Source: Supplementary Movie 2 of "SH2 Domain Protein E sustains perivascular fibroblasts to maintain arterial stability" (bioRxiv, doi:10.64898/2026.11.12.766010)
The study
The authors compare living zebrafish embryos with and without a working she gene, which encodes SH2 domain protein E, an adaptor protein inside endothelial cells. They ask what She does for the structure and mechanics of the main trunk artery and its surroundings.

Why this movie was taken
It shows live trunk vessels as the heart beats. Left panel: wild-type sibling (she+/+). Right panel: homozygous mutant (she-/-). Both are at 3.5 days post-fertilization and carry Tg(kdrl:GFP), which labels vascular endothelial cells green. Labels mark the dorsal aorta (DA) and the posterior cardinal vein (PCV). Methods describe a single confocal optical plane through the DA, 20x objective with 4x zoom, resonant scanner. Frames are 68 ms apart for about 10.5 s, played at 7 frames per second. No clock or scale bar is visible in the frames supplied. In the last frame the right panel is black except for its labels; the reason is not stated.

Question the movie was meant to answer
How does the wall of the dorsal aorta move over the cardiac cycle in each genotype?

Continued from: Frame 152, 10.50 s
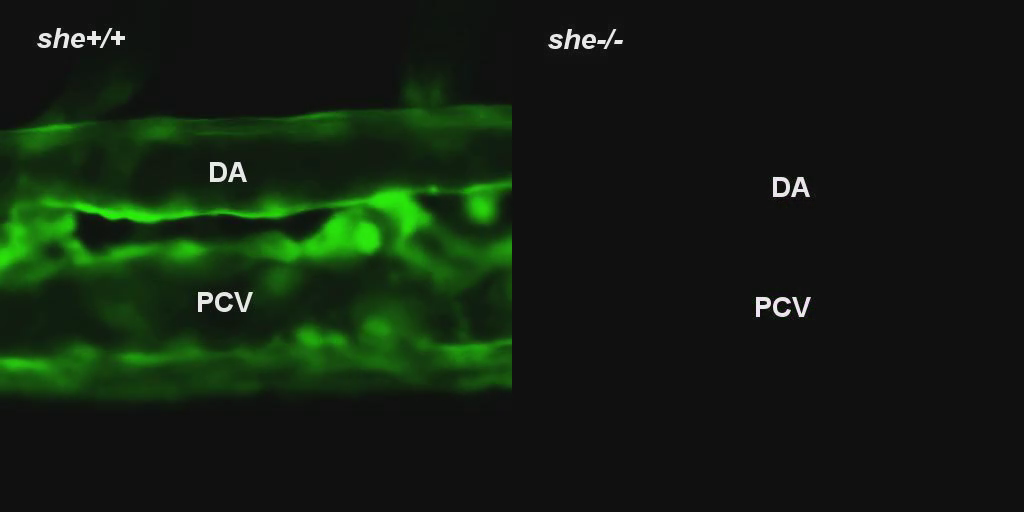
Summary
The dorsal aorta carries pulsing blood down the trunk, and the cardinal vein below returns it. The kdrl:GFP reporter shows that both embryos have a separate artery and vein with intersegmental vessels, so this layout does not require She.

Both aortas pulse with every heartbeat. Each beat pushes the aortic floor away from the roof within one or two frames, and the floor then recoils more slowly, as expected of an elastic wall loaded by brief ejections. The roof hardly moves, probably because the notochord backs it, and the vein beneath is displaced slightly in the same direction as the aortic floor. The sibling makes about 22 beats in 10.5 s (2.0 per second) and the mutant about 35 in 10.2 s (3.4 per second, if both recordings share the same frame interval). Mean calibre does not change in either, so each stretch is fully recovered.

Labelled cells show flow: one crosses the sibling's vein from 2.92 to 3.34 s, and one passes from a mutant intersegmental vessel into the vein from 8.41 to 8.55 s. The mutant signal ends after 10.22 s, probably because that recording was shorter.

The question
The wall moves cyclically in both genotypes, by only one to three percent of calibre. The sibling's aorta widens by about 0.7 to 1.1% along most of its length and by a little over 2% near one end; the mutant's by about 1.4 to 2.9%. In this pair the mutant's artery therefore pulses faster and, at most places, proportionally further, roughly twice as far in typical floor travel relative to width. The ranges overlap, the mutant has only about four frames per beat, and there is one embryo of each genotype. Larger motion would fit a more compliant wall, but a stronger pressure pulse or looser surrounding tissue would fit too, so stiffness cannot be inferred without blood pressure. Diameter traces with pressure or heart output, in several embryos, are needed.

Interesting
The mutant aorta is about three-quarters of the sibling's width throughout the beat, while the veins look similar. In the authors' 3 to 5 day time-lapse the mutant aorta starts open and later collapses while an artery with restored endothelial She stays open, so the narrowness here may be an early stage of that. An off-centre plane or ordinary variation could also explain it. Confidence is low to moderate. Cross-sections from z-stacks in many siblings would test it.

The mutant's pulse rate is well above the sibling's. In the authors' heart movie at 4 days the two genotypes differ far less (about 2.2 and 2.4 beats per second), so this may be individual variation, temperature or a different frame interval. Heart and aorta filmed together would tell.

Rounded kdrl:GFP-positive cells stud the mutant aortic floor and ride with it on each beat, so they are anchored. They are probably thick endothelial bodies, since release of blood-forming cells peaks earlier, at about 42 to 52 hours [PMC8085226], but late ones are possible. A link to She is a guess. Counts with runx1 or cmyb reporters would test it.

A strand near a mutant intersegmental base seemed to cross the aorta. The labelled cell that drained into the vein just beside it suggests an intersegmental vein passing alongside the artery, as about half of these vessels do [PMC6737902]. Confidence is moderate. Z-stacks with a blood tracer would settle it.

